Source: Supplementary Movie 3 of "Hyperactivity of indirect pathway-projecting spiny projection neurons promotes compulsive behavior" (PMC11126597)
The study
The authors image calcium in spiny projection neurons of the central striatum in freely moving mice, comparing Sapap3-knockout mice (a model of compulsive grooming) with wild-type littermates, and ask how different neuron types are active around spontaneous grooming.

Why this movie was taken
It is an example recording from one A2a-Cre mouse, in which Cre-dependent GCaMP6m (brighter when calcium rises) is expressed selectively in D2 (indirect-pathway) neurons. Whether this mouse is knockout or wild type is not stated. It was filmed through an implanted 500 µm GRIN lens with a head-mounted one-photon miniature microscope during a baseline grooming session. Left: raw fluorescence, grey. Right: signal extracted by CNMFe software, in false colour. The lower half is black in the first and last frames. The mouse's behaviour is not shown in those frames. Sped up 8x; about 40 min in all. The printed clock runs from 0.10 to 2409.70, evidently seconds, about 0.8 s per movie frame. No scale bar.

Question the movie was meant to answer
Can the activity of individual D2 neurons be picked out of the raw recording, and where and when in the field do signals change over the session?

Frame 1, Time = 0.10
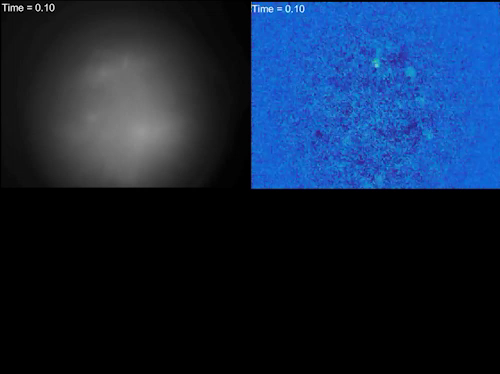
D2 spiny projection neurons of the central striatum are the indirect-pathway output cells: they receive glutamate from cortex and thalamus and send GABA to the external globus pallidus, classically restraining or shaping action. From other work, these neurons rest strongly hyperpolarised and fire only when many excitatory inputs converge. Spikes and dendritic depolarisation then let calcium in through voltage-gated channels and NMDA receptors, and GCaMP6m brightens within a fraction of a second and fades over a second or more, so it reports bouts of activity rather than single spikes. SAPAP3 is a postsynaptic scaffold at corticostriatal synapses, and its loss causes compulsive grooming; the recording asks when individual D2 cells become active, though this animal's genotype is not given.

At the start, most of the population shows no distinguishable calcium signal, as expected of sparsely firing cells. The raw view is dominated by a broad glow, probably baseline GCaMP in out-of-focus somata and neuropil, with only a few faint spots. In the extracted signal, one compact source stands out, with a weaker, rounded, soma-like one nearby; these are probably active D2 neurons. A single frame cannot show whether their calcium is rising or decaying, and the grainy remainder is mostly residual noise.

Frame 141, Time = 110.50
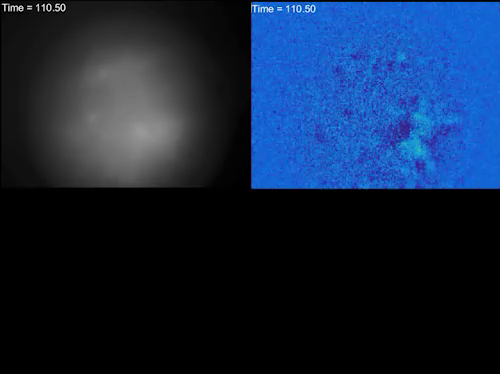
Over these first two minutes, a shifting minority of D2 neurons becomes active in brief bouts, with most of the population quiet at most moments. At 14.5 and 19.3 s, several separate sources are raised together, possibly small ensembles sharing excitatory input, although the tissue is displaced by about a tenth of a cell width in these frames. By 38.5 s they have given way to one intense, soma-sized source and a second strong one, both also visible in the raw view, so they are very likely real cells. By 58 s both have faded, as expected once spiking stops and calcium is pumped out. The weaker rounded source from the start is faintly raised again at 38.5 s, supporting a neuron. At 96 s a compact source lights about a cell width from the earlier intense one, too far for tissue movement, so it is probably a neighbour. At 100.9 s one cell at the field's edge is intense alone, with a raw streak beneath it.

At 110.5 s, a broad patch is raised beside a darkened zone. The raw tissue there brightens by about 7% while the opposite side hardly changes and the field has barely moved, so this is probably calcium in neuropil or out-of-focus cells. The darkened zone does not dim in the raw view and is probably over-subtraction. I would not count the patch as identified neurons.

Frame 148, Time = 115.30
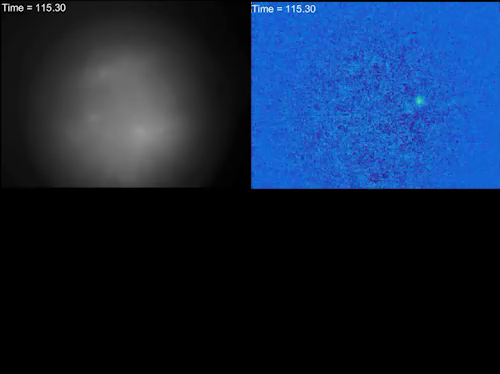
A single D2 neuron has probably become active within the last five seconds, while the cells around it stay quiet. One compact, soma-sized source now stands out where nothing was raised at 110.5 s, so GCaMP6m there reports calcium that entered during this interval, most likely with a short burst of spikes driven by convergent cortical and thalamic input. The same site was also raised at 58 s, which supports a neuron used more than once. Its neighbours show no matching rise, which fits excitation strong enough to recruit one cell rather than a local cluster. The raw view shows no clear spot there, so the identification rests on the extraction, and two time points cannot say whether calcium is still climbing or already falling.

The broad patch and the darkened zone beside it have disappeared together, and the raw glow beneath the patch has returned to baseline. The field hardly moved, so a brief local calcium signal in neuropil or out-of-focus cells has probably decayed, taking the subtraction error beside it away too.

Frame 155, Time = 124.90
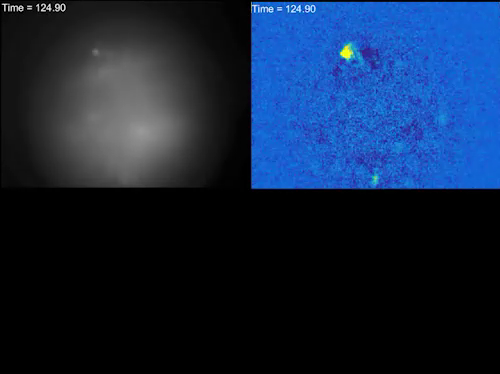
Activity passes to different D2 neurons over these ten seconds, and one cell goes through an especially strong bout. The cell active at 115.3 s is back at baseline by 120 s, so its spiking must have stopped and its calcium been cleared within five seconds. At 120 s two close, weak sources are raised, perhaps neighbours sharing input, and they too are gone by 124.9 s. By then an intense soma-sized source has appeared near the field's edge. It also stands out in the raw view, and the same site was intense at 24 s, so it is very likely one neuron recruited again, probably firing a sustained burst under strong convergent excitation. Far from it, a weak source already present at 120 s is stronger, suggesting independent recruitment.

The darkened zone beside the intense cell is probably over-subtracted background rather than inhibition, since the raw landmarks have hardly moved. Such a pairing can therefore accompany a real cell.

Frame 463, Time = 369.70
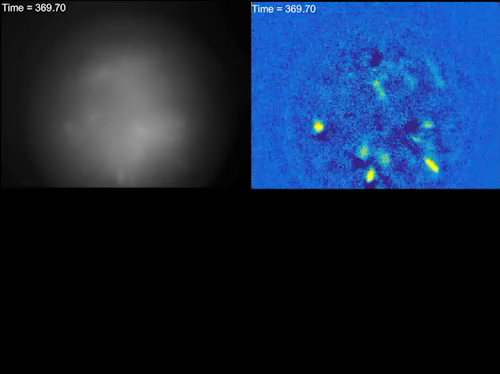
The D2 population alternates between sparse activity, with one or two raised sources at many moments, and brief coordinated bouts recruiting many cells. At 196.9 s about five sources are raised together. At 283.3 s six scattered sources are intense, each with a raw counterpart, and the edge cell of 124.9 s is among them, so a neuron that fired almost alone also joins a group. Between bouts, the 288 s source returns to the site of the 96 s cell. It lies about a cell width from a persistent faint raw spot, so it is probably the neighbour of the cell that makes that spot. The 326 s source returns to the site of the 115.3 s cell.

At 369.7 s, three sources are intense and several more are moderately raised across the field. Two of the intense ones match faint raw spots, and the raw glow rises by about 5%, unevenly. Such co-activation probably reflects shared cortical or thalamic drive; in other work, D2 and D1 ensembles are co-active during spontaneous movement (PMC12844889), but whether this mouse is moving or grooming is unknown. The tissue is displaced by about an eighth of a cell width, too little to create the intense sources but enough to add flanking dark zones. The elongated sources could be dendrites, adjacent cells or lens distortion, so I would not count every patch as a neuron.

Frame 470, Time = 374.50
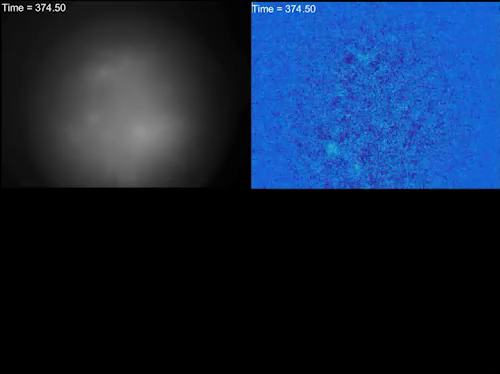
The coordinated D2 bout has ended: within five seconds, all the strongly active sources have returned to baseline, and the population is nearly silent again. In the raw view, the spots beneath two of the intense sources have also faded, so the loss is not just a product of extraction. If these were real calcium transients, the cells stopped firing together, probably because shared excitatory input was withdrawn and the neurons fell back to their hyperpolarised rest. Pumps and exchangers could then clear the calcium, and five seconds is ample for GCaMP6m to fade.

The dark zones vanished along with the sources, which keeps a brief movement or focus shift in play as part of the 369.7 s pattern. Steady raw landmarks sit in nearly the same places in both frames, so any lateral shift did not persist.

One weak, rounded source is now raised where none stood out before, perhaps a different neuron slightly active or out of focus. A fainter one nearby is too close to noise to call.

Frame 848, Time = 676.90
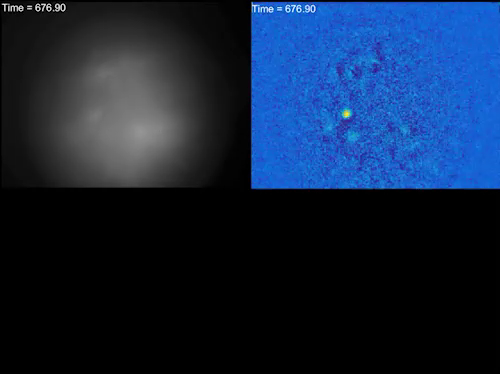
The D2 population moves through several brief group bouts into its longest coordinated episode yet, which builds over about 20 s. Seven sources are raised at 456.1 s. At 465.7 s one cell is intense in both views, but the lens rim and the frame's border also shift, so the streaks around it are mostly motion. Activity is weak at 528 s. From 571.3 s several sources are raised, and at 576 s two of the strong ones appear in the raw view. At 580.9 s two others are intense, one at the persistent raw spot, and at 585.7 s an edge cell dominates. At 590.5 s about sixteen sources are raised and the raw tissue brightens by about 12%, unevenly, by up to a quarter in places. By 595.3 s one intense source remains. The changing membership fits repeated waves of shared cortical or thalamic input; a small displacement at the peak probably adds some dark flanks.

A source at the field's edge, seen at 427 s, is raised again at the same site at 629 s, probably one D2 neuron reused.

At 676.9 s one intense, round soma-like source stands out at the site of the 96 and 288 s cell, beside the persistent raw spot, which now extends toward it. It is probably that spot's neighbour. Without behaviour, none of these bouts can be tied to grooming.

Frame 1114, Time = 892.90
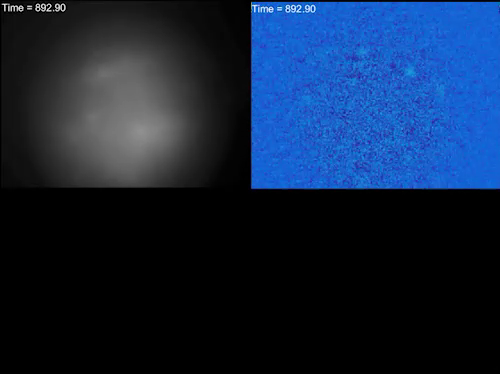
D2 neurons fall back to sparse, brief activity, but small groups still fire together three times before the population quiets again. The intense cell of 676.9 s is at baseline by 710.5 s. The extension of the raw spot beside it has also gone while the spot itself persists, so the transient probably came from a close neighbour of the cell that makes the spot.

By 748.9 s almost nothing is raised, yet at 758.5 s about ten scattered sources are, several of them strong, and by 782.5 s only one near the edge stands out. At 811.3 s another group lights. At 849.7 s about ten sources are raised; the strongest is at the 676.9 s site, with a clear raw counterpart, so that neuron can fire almost alone or in company. Such recruitment probably reflects shared excitation, and the field moved by only about half a pixel at 849.7 s, so motion is not the main cause.

At 854.5 s two well-separated cells are strongly raised, and by 892.9 s one weak source remains, at a site also faintly raised at 0.10, 38.5 and 820.9 s. That recurrence suggests one neuron recruited repeatedly, weakly or out of focus. The silences fit hyperpolarised neurons awaiting convergent excitation.

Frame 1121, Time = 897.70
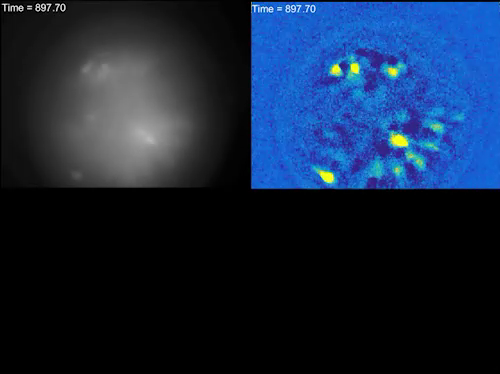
A coordinated bout recruits D2 neurons across the field within five seconds of near silence, comparable in breadth to the peak at 590.5 s and covering more of the field. Five sources are now intense and a scatter of others is weakly raised. Four of the five also stand out in the raw view, including one near the edge where no spot was visible before, so most are probably real cells filling with calcium. The raw tissue between them brightens too, by about 11% overall but from 3% to 22% in different regions. That unevenness argues against a change in lamp power and fits calcium in neuropil and out-of-focus cells; in other striatal neurons, neuropil brightens synchronously across the whole field (PMC6338468). The persistent raw spot has barely moved or brightened, and any displacement is only about an eighth of a cell width, so a sideways shift cannot explain the bout.

Such fast, spatially scattered recruitment suggests cortical or thalamic input reaching many neurons at once, enough to lift them out of their hyperpolarised rest. The weaker, outward-stretched sources could be lens-distorted cells, dendrites or motion, and the dark zones between sources are probably over-subtraction rather than inhibition. Whether the mouse began moving or grooming is unknown.

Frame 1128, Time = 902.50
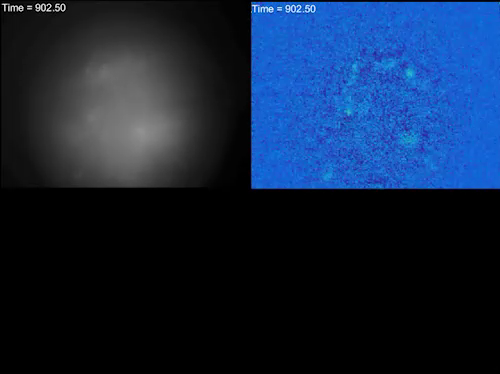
The field-wide bout collapses within five seconds, and the D2 population is almost quiet again. All five intense sources have lost most of their signal. In the raw view the bright streak, the edge spot and one of the upper spots have dimmed, and the broad glow of the tissue is back at its earlier level, so this is more than an extraction effect. The cells probably stopped firing together as shared excitation fell away, leaving pumps and exchangers to clear their calcium.

Weak signal lingers at or near three of the formerly intense sites. This could be the tail of GCaMP6m decay or low residual firing, though the broad remnant beside the strongest source is offset and may be neuropil or out-of-focus cells. Two other weak, compact sources sit away from those sites. One was already weakly raised at 892.9 s, and the other lies close to the site active at 676.9 and 849.7 s, so both are probably cells with their own timing.

The dark zones have faded with the bout, as after 369.7 s, so brief motion may have contributed; persistent raw landmarks show no lasting shift.

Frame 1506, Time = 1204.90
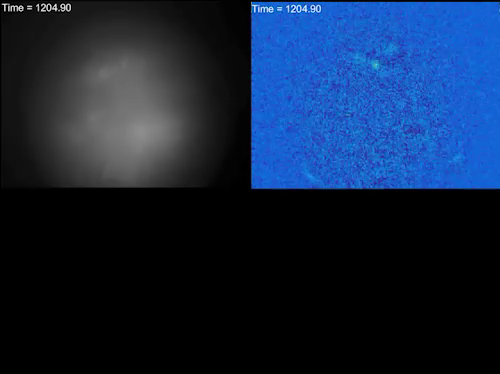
D2 neurons alternate between sparse firing and several small-group bouts, and are nearly silent again by 1204.9 s. At 984.1 s the cell at the persistent raw spot becomes intense, with a bright raw streak running from it toward a second strong source and a few weaker ones elsewhere. The streak could be a dendrite or closely packed cells. At 1003.3 s one cell near the field's edge is intense and several sources are moderately raised on both sides. The field has not measurably moved, so this bout is probably real shared recruitment. By 1051.3 s only one weak source remains. Small groups appear at 1065.7 and 1123.3 s, both including the edge cell of 124.9 s, with a different edge cell dominant at 1104.1 s between them.

A soma-like source raised in the 1003.3 s bout returns at the same site at 1152.1 s with only one other clear source. It is probably one neuron that can be recruited either with an ensemble or almost alone, rather than a fixed member of one group. At 1176.1 and 1190.5 s several sources are raised together, in largely different places, so successive groups draw on different cells.

Now one compact source remains, over a faint raw spot and at the site raised at 0.10 s, very likely one D2 neuron.

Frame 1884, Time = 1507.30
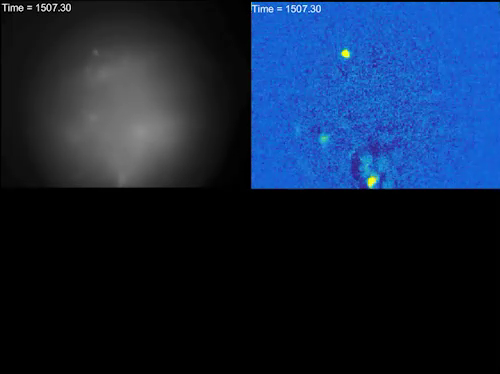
D2 neurons pass through repeated group bouts separated by solitary firing and near silence, before two distant cells become strongly active. At 1238.5 s the cell at the persistent raw spot is intense. The broad patch of 110.5 s returns with it in nearly the same form, again brightening the raw view without a matching shift, so that patch is probably a recurring neuropil or out-of-focus signal. Five seconds later other sources are strong, including a stretched pair near the lens margin. At 1252.9 s an intense source matches a raw spot about a cell width from the 1204.9 s cell, so it is probably a neighbour.

About seven weak sources are raised at 1305.7 s, and one cell at 1353.7 s. Groups then return at 1411.3, 1430.5 and 1444.9 s. At 1411.3 s the raw tissue brightens by about 5% with almost no displacement, so shared excitation is more likely there than motion; at 1430.5 s a larger shift contributes.

Almost nothing is raised at 1454.5 s. By 1507.3 s two intense sources coincide with a compact raw spot and a bright streak at the field's edge, so both probably contain real transients. The compact one is at the 124.9 s site, also active within the 1444.9 s group. A third, moderate source lies at nearly the site of one raised at 1305.7 s, suggesting one neuron recruited in different company.

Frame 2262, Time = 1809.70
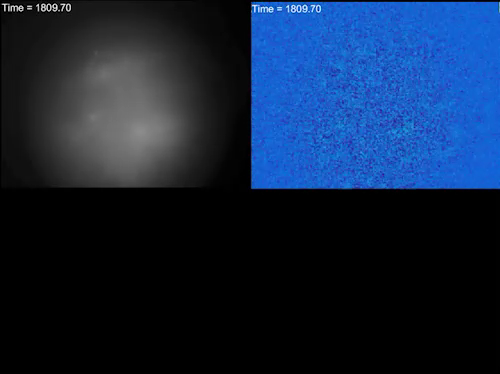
D2 neurons hand activity from the two intense cells to a different group within five seconds, then fire mostly in brief, small bouts until a final group bout just before the silence. At 1512.1 s one new source is intense, with a matching raw spot, and about six more are moderate, while the edge source of 1507.3 s has gone and the compact one is nearly so. By 1516.9 s a single other cell dominates, also visible in the raw view. By 1555.3 s only two weak sources remain. At 1608.1 s one intense source coincides with a raw spot and lies at the site of the 629 s cell, very likely the same neuron. The band trailing from it could be a dendrite, neighbouring cells or motion.

At 1708.9 s about five moderate sources are raised, which fits weak shared excitation, although the raw view hardly changes. One edge source is intense at 1756.9 s. At 1771.3 s about eight sources are raised together. The edge cell of 124.9 s fires strongly at 1790.5 s and again at 1800.1 s.

At 1804.9 s about six sources are strong, including the 1608.1 s cell, and the raw tissue brightens by about 4%. All are gone by 1809.7 s. The persistent raw spots remain distinct, so the cells have probably fallen silent together rather than out of focus.

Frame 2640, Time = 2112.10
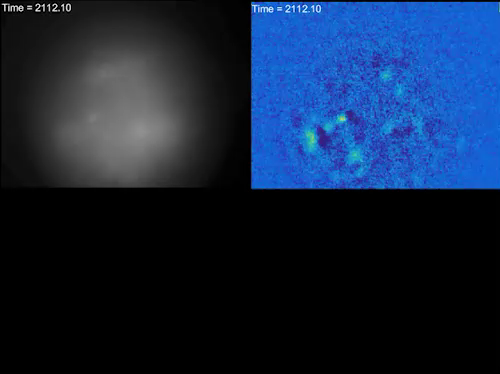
D2 neurons fire mostly in one- or two-cell bouts until one of the strongest field-wide bouts of the session, whose decaying remainder is seen at 2112.1 s. An edge source at 1857.7 s matches a faint raw streak, so it is probably a real cell. At 1867.3 s many weak patches appear as the raw tissue brightens by about 4%, probably neuropil more than identified cells. The edge cell of 124.9 s is intense at 1872.1, 1968.1 and 2064.1 s, a reliable solitary participant. At 1910.5 s two distant sources are raised, one exactly on the persistent raw spot, making that spot very likely a D2 neuron with visible resting GCaMP. It is intense again at 2073.7 s.

At 2107.3 s that cell flares far above its resting level in the raw view, about fifteen other sources are raised, and the whole tissue brightens by about 12%, unevenly, from a weak state five seconds before. The lens rim also shifts and the tissue is displaced by about a quarter of a cell width. Movement therefore coincides with the bout and distorts its edges, but it cannot produce the flare. Shared cortical or thalamic excitation is the likelier cause.

By 2112.1 s the cell has lost most of its signal and glow lingers mainly around it and on the same side of the field. The elongated source there lies over a diffuse raw patch, perhaps out-of-focus cells or neuropil.

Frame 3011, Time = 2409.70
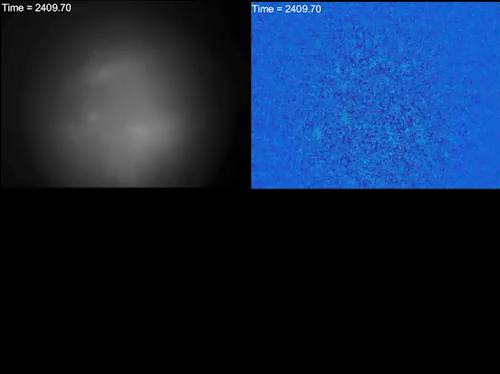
D2 neurons drop out of the group episode into isolated bouts that continue almost to the end, with one more field-wide brightening. The edge cell of 124.9 s is intense at 2131.3 s, and five seconds later a row of sources near it is raised, the strongest with its own raw spot. By 2160.1 s only a faint compact source remains, about a cell width from the persistent-spot neuron. At 2208.1 s one soma-sized source is intense, with a weaker one toward the field's edge, but neither has a clear raw counterpart.

At 2260.9 s the site of the 96 and 676.9 s cell is strongly raised beside the persistent spot, so two neighbouring D2 cells can probably be told apart and recruited separately. Broad, dark-flanked patches surround it. The raw tissue brightens by about 8% while the field moves only half a pixel, so these are probably neuropil or out-of-focus activity with subtraction error, not motion alone. The 124.9 s edge cell fires at 2265.7 s and again at 2308.9 s, matched by its raw spot each time; the curved trail beside it is uncertain.

Single cells are still strongly raised at 2395.3 and 2404.9 s, and the last frame is nearly silent. Persistent raw spots remain visible throughout, so this quiet is genuine but brief. Individual D2 neurons can thus be picked out during strong bouts, but weak or broad signals remain ambiguous, and none can be tied to grooming here.

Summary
D2 spiny projection neurons send inhibition to the external globus pallidus. From other work, they rest strongly hyperpolarised and fire when a small number of powerful cortical and thalamic inputs overcome that rest (PMC11057506). Calcium then enters, and GCaMP6m reports the bout. Here, most of the population was quiet at most moments. Sampled every 4.8 s, the field held a median of one intense source, none in about a quarter of frames and five or more in about 7%. Individual cells lit briefly, often at sites used again and again.

Multi-cell bouts interrupted this throughout, for example near 283, 369.7, 758.5, 849.7, 984.1, 1243, 1411 to 1445, 1512.1 and 1804.9 s. The three largest peaked at 590.5, 897.7 and 2107.3 s, when the raw tissue itself brightened by 11 to 12%. The one at 897.7 s rose from near silence and collapsed within about five seconds on each side, while the one at 590.5 s built over about 20 s, which probably reflects shared excitation arriving and being withdrawn. Intense sources were rarer in the last fifth of the session. Raw landmarks persisted, so focus was not lost, but raw brightness had fallen by about 6%, so fewer detected events need not mean less firing.

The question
The movie answers this partly. Strong, compact bouts can be picked out of the raw recording: at 1507.3 s both intense sources have raw counterparts, at 369.7 s two of three, at 897.7 s four of five and at 283.3 s all six. Weak, broad or elongated sources usually lack a clear raw spot. Motion is a limited confound: the tissue usually moved by far less than a cell width, and nearly half of the multi-cell moments occurred with almost no displacement. The largest displacements, at 465.7, 590.5 and 2107.3 s, did add streaks and dark flanks. Dark zones beside bright sources are probably over-subtraction.

Signals change across most of the central field and its cropped edge, singly or in scattered groups, throughout the session. The outer margin stays flat, probably because the lens collects little light there. Without behaviour or genotype, the movie cannot link activity to grooming.

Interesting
First, scattered D2 neurons become active together while the tissue between them brightens unevenly. This could mean shared input at movement starts or state changes, with out-of-focus cells and neuropil carrying much of the glow; in striatal cholinergic neurons, neuropil brightens synchronously across the field (PMC6338468). Similar brightenings, more often, occur in the paper's D1 and pallidum-projecting example movies, so they are not special to D2 cells. I am fairly sure the co-activation is real, but not of its cause. Aligning traces to video and accelerometer data, with a calcium-insensitive red marker to control for motion, would test it.

Second, ensemble membership looks flexible. One edge cell was raised at the same site in about twenty separate bouts, nearly alone at 124.9 s and in groups at 283.3 and 1444.9 s. The cell at the persistent raw spot and its neighbour, about a cell width away, were each raised dozens of times or nearly so, in small and large company. In other work, individual striatal neurons also respond unreliably to the same action while the population response stays stable (PMC11057506). Confidence is moderate. Comparing co-activity over full traces with shuffled data would test it.

Third, some weak or broad signals recur at fixed sites. A rounded source returns from 0.10 to 2347 s without becoming intense, and a broad patch at 110.5 s returns in nearly the same form at 1238.5 s. The first could be a weakly recruited or out-of-focus neuron, the second neuropil or a deeper cell group. Confidence is low; two-photon imaging through the lens at several depths could distinguish these.

